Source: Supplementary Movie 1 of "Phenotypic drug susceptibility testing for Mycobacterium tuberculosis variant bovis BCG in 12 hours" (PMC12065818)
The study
The authors load mycobacteria into a microfluidic chip, supply drug-free medium to one row of microchambers (reference) and drug-containing medium to the other (treatment), film both by phase contrast, and use a neural network (Omnipose, retrained on mycobacteria) to measure total cell area and growth rate per chamber.

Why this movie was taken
It illustrates segmentation of Mycobacterium bovis BCG wild type (sub-strain not stated). Panels, left to right: a, phase contrast, reference, no antibiotic; b, phase contrast, isoniazid (INH) 0.5 mg/L; c and d, segmented masks of a and b. The network drawing in the middle is only a graphic. No fluorescent marker is used; mask colours are computer-assigned, and their constancy between frames is not stated. Chambers are 50 × 60 × 1 µm, with constrictions at the end that retain cells while medium flows through. The printed clock runs 00:00 to 27:00 (h:min). In the BCG protocol, images are taken every 10 min at 37 °C and drug is added to the treatment row after 3 h. No scale bar.

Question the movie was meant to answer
How do the masks compare with the phase-contrast cells over time, and how does the cell-covered area behave in each chamber?

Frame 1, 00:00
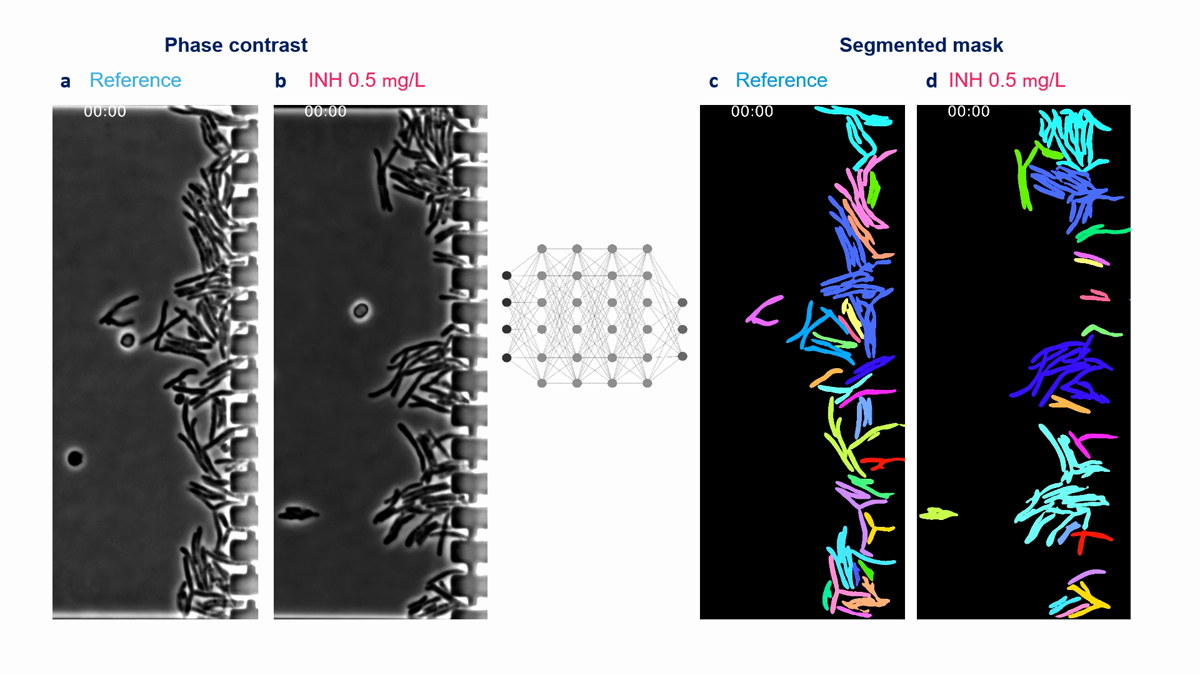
Mycobacterium bovis BCG is a slow-growing rod that extends mainly at its poles, where it inserts new peptidoglycan, arabinogalactan and mycolic acids. In other work, isoniazid, a prodrug activated by the catalase-peroxidase KatG, blocks InhA and so starves this envelope of mycolic acids. The experiment asks how soon that block slows the gain in cell area compared with untreated siblings. If the clock starts with imaging, the protocol's 3 h delay means neither population has met the drug yet.

Both populations are sparse founders, carried by the flow against the constrictions that retain them, with most of each chamber still empty. The reference cells line nearly the whole barrier, whereas the treatment cells sit in separate clusters, so each chamber is best judged against its own start. Many rods lie side by side or in V and Y shapes, consistent with waxy, adhesive envelopes and with daughters that stay hinged after division, though loading could also arrange them this way.

The masks follow the rods closely and omit the round bodies, probably debris. Touching rods often share one label, so the masks report covered area better than cell number. The dense spindle-shaped clump away from the treatment barrier is counted as cells, though its identity is uncertain.

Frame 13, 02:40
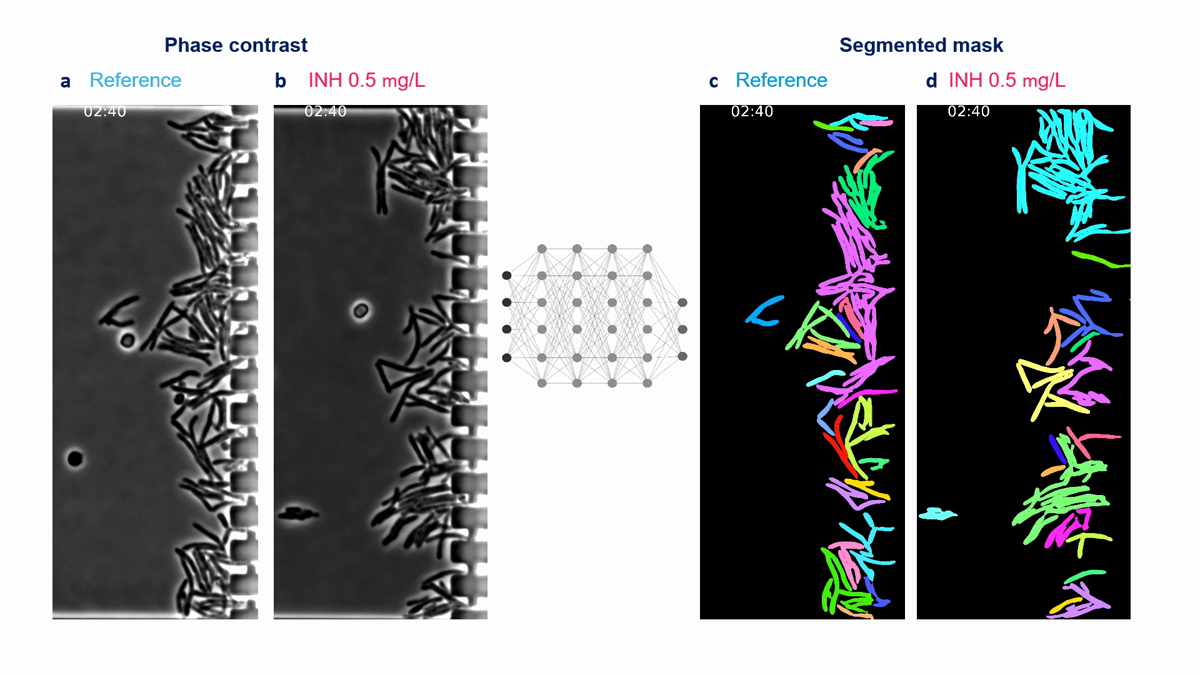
Both populations are growing while they reposition. Covered area rises by about a tenth in each chamber by 02:40, as expected for BCG, which divides every 18–24 h in rich medium (PMC5871693). Rods unstacking in the treatment chamber may add to its share, but the two chambers start with similar gains.

The biggest change is in the treatment chamber's middle cluster, where tightly aligned rods spring between 00:10 and 00:20 into an open zigzag, still touching at their ends. Flow is probably prying weakly adhering cells apart. In the cluster below, a candidate division follows: between 01:00 and 01:20 a long curved rod is replaced by two shorter rods meeting at a sharp angle, with about the same combined length. This fits V-snapping, the fast mechanical separation of mycobacterial daughters (PMC5871693), although two end-to-end rods could have bent as their contact with the zigzag broke. Short rods in the gap above leave their places at the barrier, probably through the constrictions, so cell loss can lower covered area without any growth defect. If the 3 h delay applies to this clock, isoniazid cannot explain these changes.

The reference rods shift modestly, mainly at the upper end. The masks follow these movements, but labels merge and split as contacts change, so they do not track individual cells or lineages.

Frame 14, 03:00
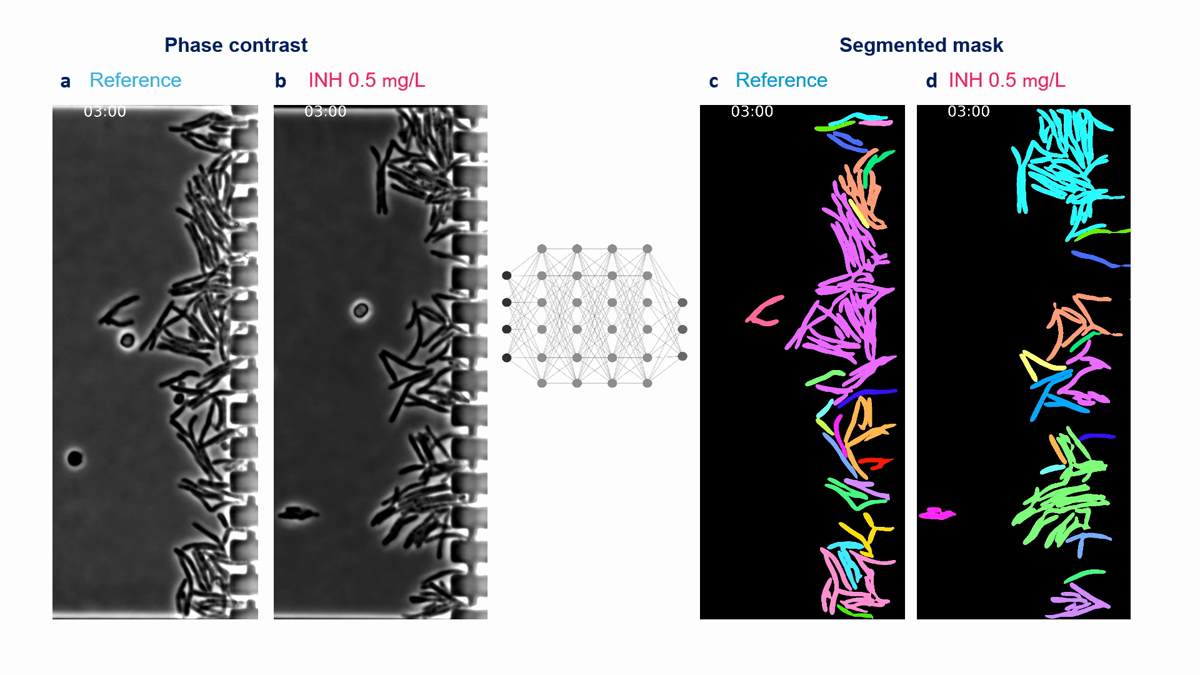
Neither population visibly gained area over these 20 minutes. That fits day-scale doubling, in which polar growth would add only about 1%, too little to see. The reference rods keep almost the same arrangement.

The clearest movement is in the treatment chamber's middle zigzag. Its outermost V-shaped pair swings slightly and separates from the rods below, so it gets its own label. Flow probably pulled apart a weak contact between waxy envelopes; no division is evident.

Most other label changes are bookkeeping: in the reference chamber, the rods of the central triangle join the large neighbouring label although the cells barely move. Covered area should be little affected by such regrouping. Thin mask tails at the treatment constrictions could be rod ends or barrier edges, a small area uncertainty.

If this clock starts with imaging, isoniazid enters about now, making this arrangement the drug-free baseline. Even then, KatG must activate it and existing mycolic acids must become limiting before growth slows, so an immediate change in area is not expected.

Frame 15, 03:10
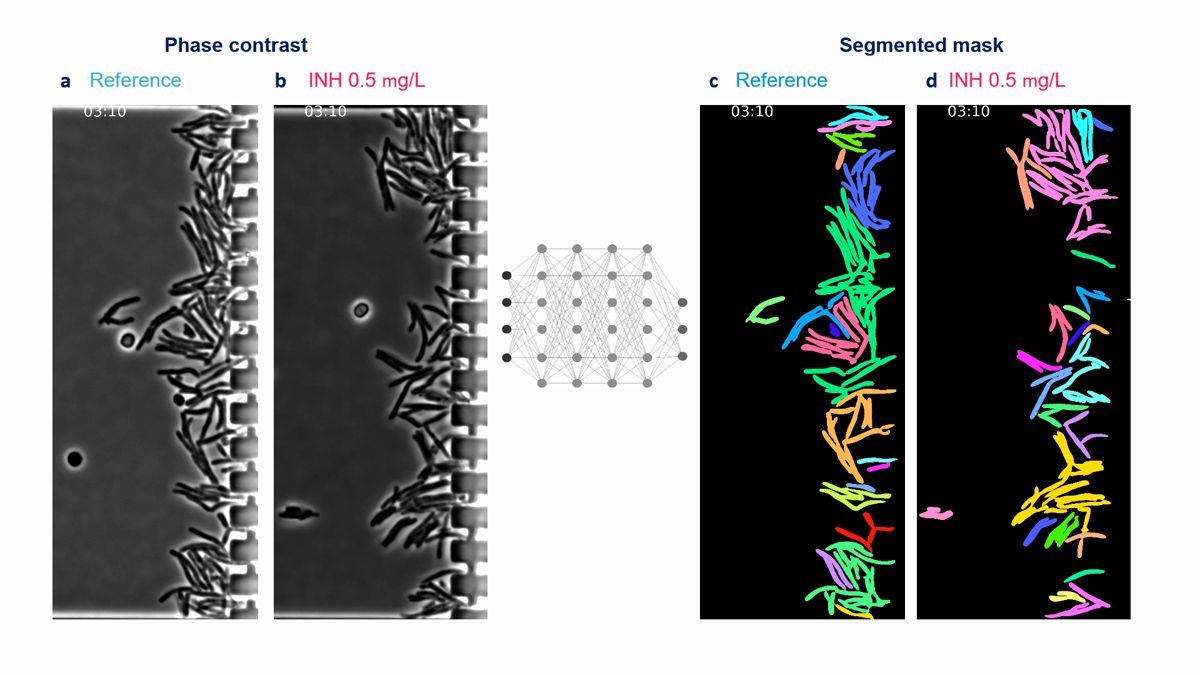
Rods in both populations are abruptly rearranged within ten minutes, far too fast for polar growth, which would add under 1% in this time. It is the largest single-step movement in either chamber so far. Because the drug-free reference moves too, isoniazid is not needed to explain it. The timing fits the protocol's 3 h drug addition, so a brief flow or pressure disturbance at the medium switch is a plausible cause.

In the reference, the central triangle opens into a fan beneath an arching pair of rods, while the rods above press along the barrier. In the treatment chamber, the V-shaped pair that had separated folds nearly parallel, and rods now occupy the gap below the zigzag, probably displaced from its neighbours. The isolated reference pair and the treatment clump stay put, suggesting surface attachment and arguing against a whole-image shift.

Treatment covered area drops by about a tenth here, but this need not mean that a tenth of the cells left. The motionless clump's mask shrinks by a similar fraction while its phase image hardly changes, so a shift in focus or segmentation probably explains much of the step; loss through the constrictions could explain the rest. The thin mask tails largely vanish although one rod remains, favouring barrier edges over rod ends. Later treatment area is best compared with this new level.

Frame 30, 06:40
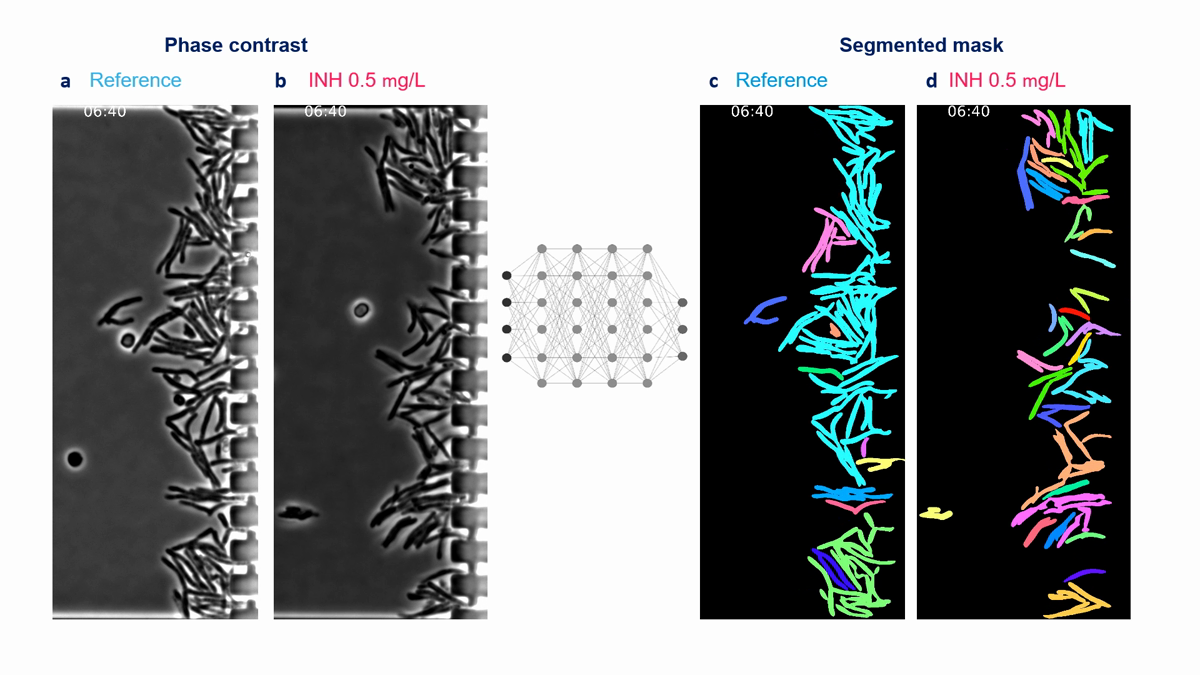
The untreated population is probably beginning to turn slow polar elongation into crowding. In its upper-middle stretch, rods packed along the barrier hold their places until 04:00, then by 04:20 have sprung apart into an open, tripod-like group that persists at 06:40. Its outer rods now project into the chamber, against the flow that should hold them back. So quick a change is too fast for growth itself; strain stored by lengthening neighbours and released as a contact slipped is a plausible cause, though V-snapping at division or flow around the pile could also contribute; no division is resolved.

Reference covered area has risen by roughly 7–9% since 03:10. The isoniazid-row rods largely keep their arrangement, with only small shifts in the middle cluster, and their covered area has not risen. They show no obvious lysis. Area has begun to diverge, but the treatment difference is still within its frame-to-frame scatter, so inhibition is suggested rather than shown.

The masks follow the new projection, but reference labels repeatedly merge and split, so the final large label reflects contacts, not a matching increase in area.

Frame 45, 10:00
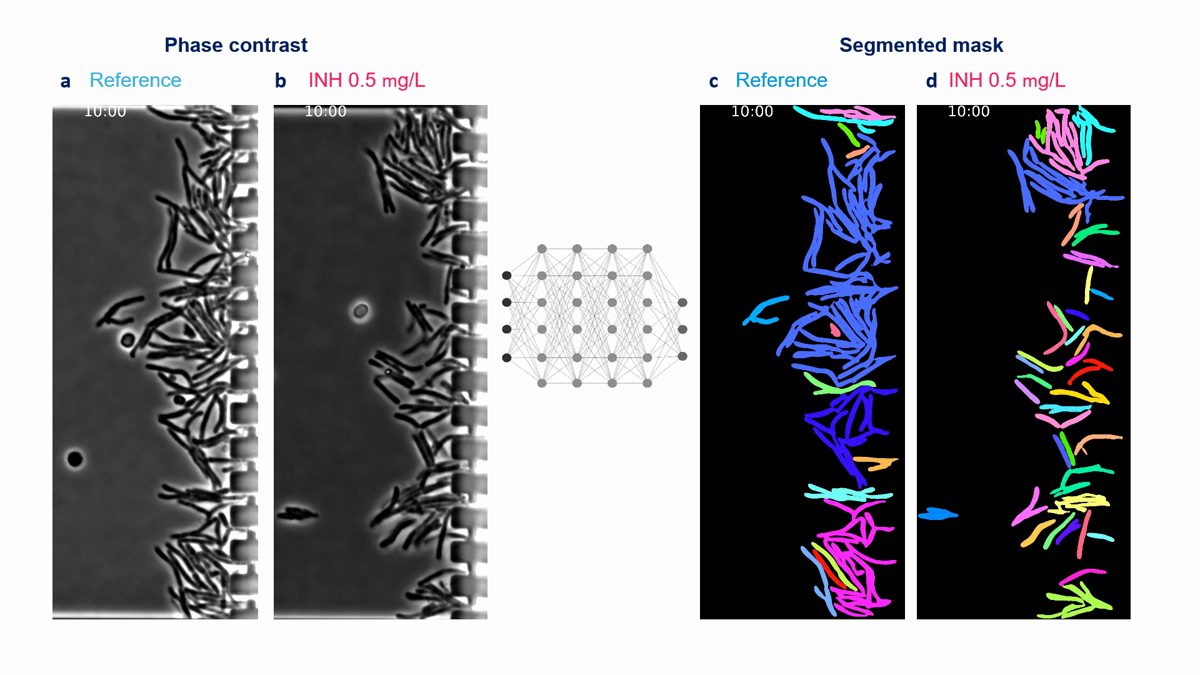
The untreated population keeps crowding outward, probably through continuing polar elongation, and now covers nearly a fifth more area than at 03:10. Its tripod-like group bends toward the fan of rods below, while near 09:00 a long rod swings out of the packed pile above and soon stands steeply along its chamber-facing edge. This second displacement supports accumulating pressure, although V-snapping or flow could also turn the rod. A compact body caught within the fan is labelled as if it were a cell, a small area error.

The isoniazid-row population still moves a little: an outer rod in the middle cluster pivots between 08:10 and 09:00, opening its pair. Pivoting alone therefore cannot separate the conditions, but covered area does, because up to 09:50 this chamber stays within a few per cent of its 03:10 level. If drug entered at 03:00, about seven hours of exposure has slowed growth without obvious lysis.

At 10:00 itself the treatment rods look thinner, the upper cluster more open and many rods separately labelled. The round body nearby also loses its dark rim, so this single image is out of focus with the rest; it shows neither division nor a change in the cells.

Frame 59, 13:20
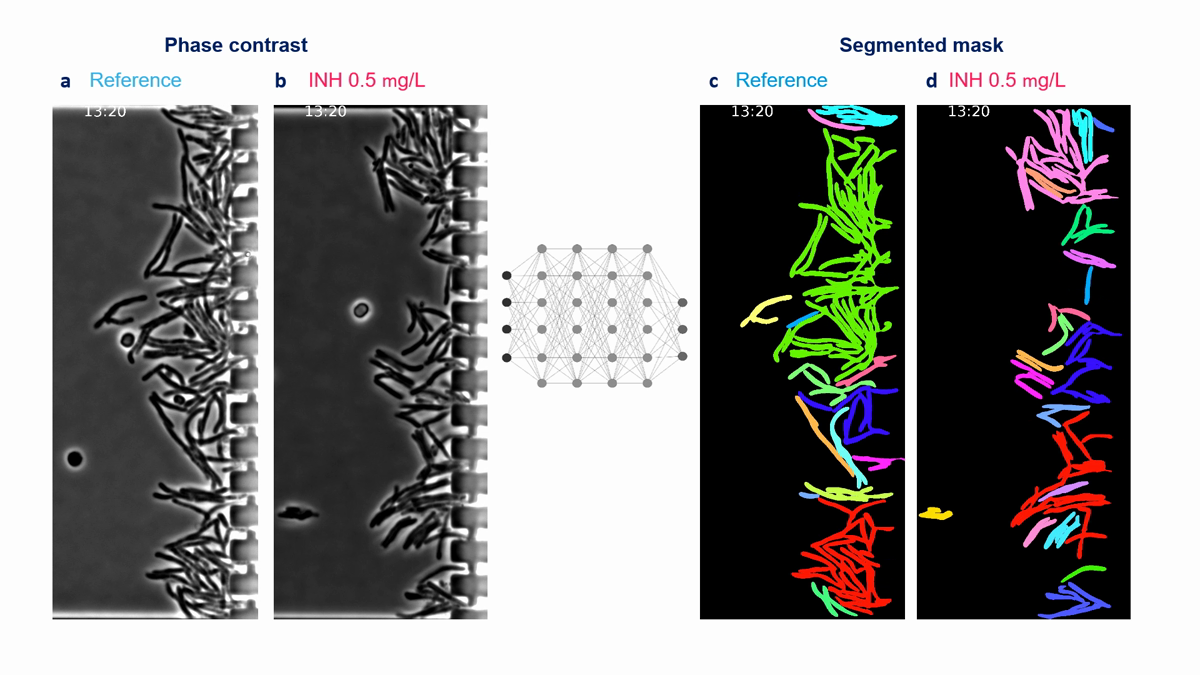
The untreated population continues to push outward, and a third site now joins in. In the loose group below the fan, a V-shaped pair already pointing into the chamber lifts between about 12:10 and 12:50, and its lower arm comes to lie along the group's outer edge. By 13:20 long rods border an opened pocket there. Meanwhile the outer rod of the tripod tilts, its base moving farther from the barrier. Repeated displacement against the retaining flow, with slow strain followed by a quicker pivot, fits polar elongation loading a crowded, adhesive pile; V-snapping remains possible. Covered area supports real growth, having risen by about a quarter since 03:10.

The isoniazid-row rods return by 10:20 to the places and sharpness they had before the unfocused image at 10:00, and then mostly keep still, with no obvious lysis. If drug entered at 03:00, ten hours of exposure has left them intact, and their covered area is only some 5–7% above its 03:10 level, close to its scatter. Growth here is clearly slower than in the reference, although a little residual elongation is not excluded.

Reference pockets mean that a larger outline overstates true cell area, so the masked area is the safer guide.

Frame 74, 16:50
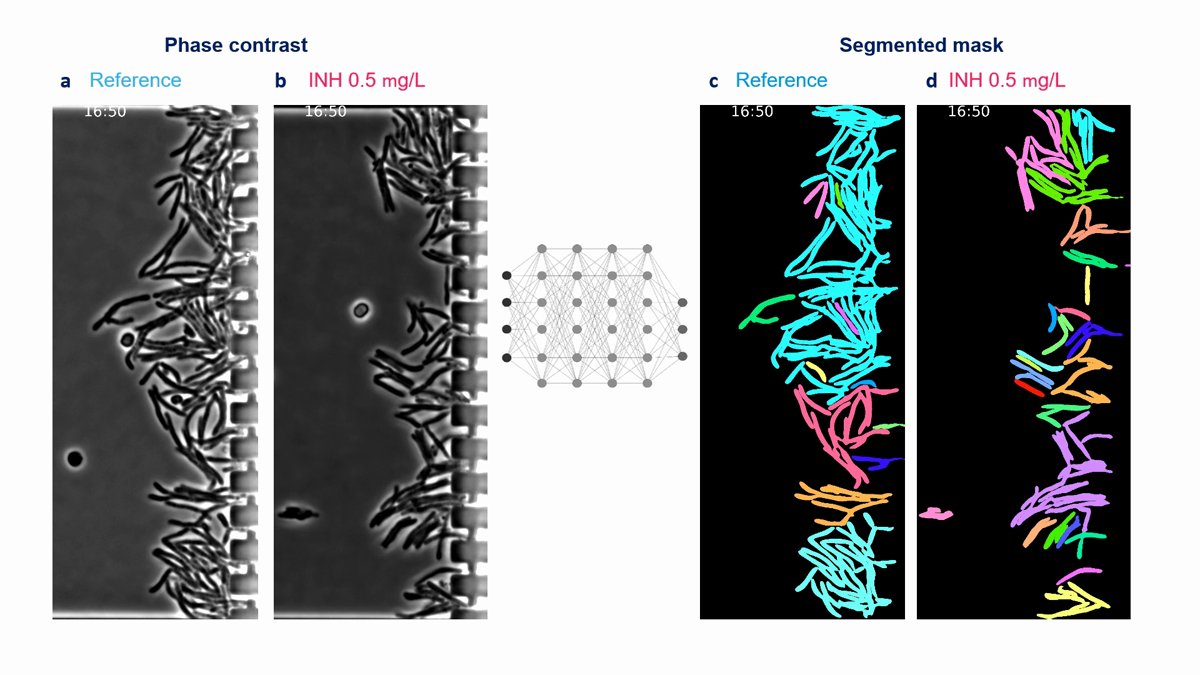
The untreated population is now elongating and probably dividing. At the top of the tripod-like group, a rod that projects nearly straight at 13:30 is sharply folded by 13:50, and by 14:00 it is two separately outlined arms of similar length in a Λ, which keeps its sharp angle for more than two hours. So abrupt a fold, followed by stability, fits V-snapping, where daughters hinge when the outer wall ruptures on one side; the pile hides the parent's inner end, so a bent contact between two rods remains possible. A second candidate follows below: between 15:20 and 15:40 the long rod bounding the opened pocket is replaced by two rods lying offset, end past end. The pocket then fills with curved rods, and the neighbouring sheaf near the barrier splays wider. Covered area, nearly 40% above its 03:10 level, shows that this is growth and not only rearrangement.

The isoniazid-row rods barely move and remain intact. If drug entered at 03:00, nearly 14 hours of exposure has let covered area rise by only about a tenth, against that gain in the reference, so slowed growth is well supported. Lack of lysis fits growth arrest but does not show survival.

Thin mask tails at the treatment constrictions reappear intermittently, so small area fluctuations there are probably segmentation noise.

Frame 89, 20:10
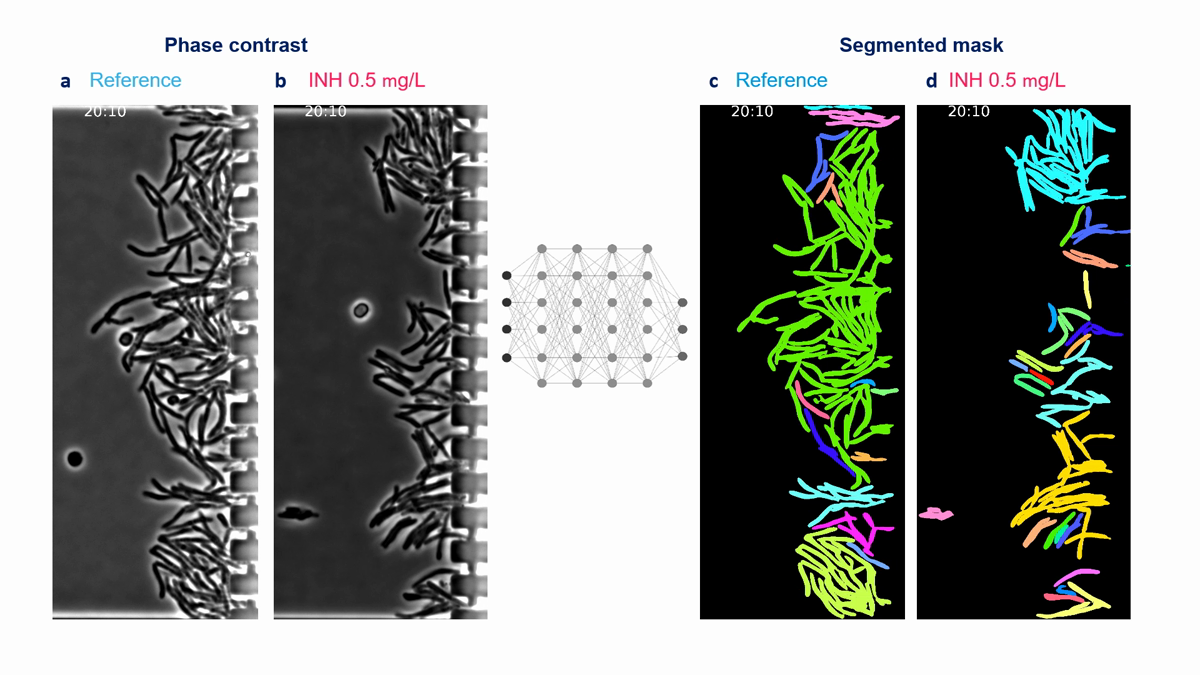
The untreated population's tripod-like group gives way, and the pile reorganises into a broader mass in two abrupt steps. Between 17:10 and 17:30 the long rods lose their triangular arrangement and drop into a layer of near-parallel rods, with one curved rod jutting into the chamber. Between 18:20 and 18:40 the pile jumps again, the reference's largest movement since 03:10: rods along the chamber-facing edge are pushed outward into an open frame, and others below it splay into a Λ. The frame mostly holds to 20:10. Both steps are too fast for growth itself. Continued polar elongation probably loaded the pile until adhesive contacts slipped, although flow could have triggered them. Covered area rises steadily through both, reaching nearly half again its 03:10 level, so rearrangement alone cannot explain the broader mass.

The isoniazid-row rods scarcely move and stay intact. If drug entered at 03:00, 17 hours of exposure leaves their covered area only about a tenth above its 03:10 level, strengthening the case for slowed growth, though not for killing.

The masks follow both outcomes, but the huge reference label reflects contacts closing.

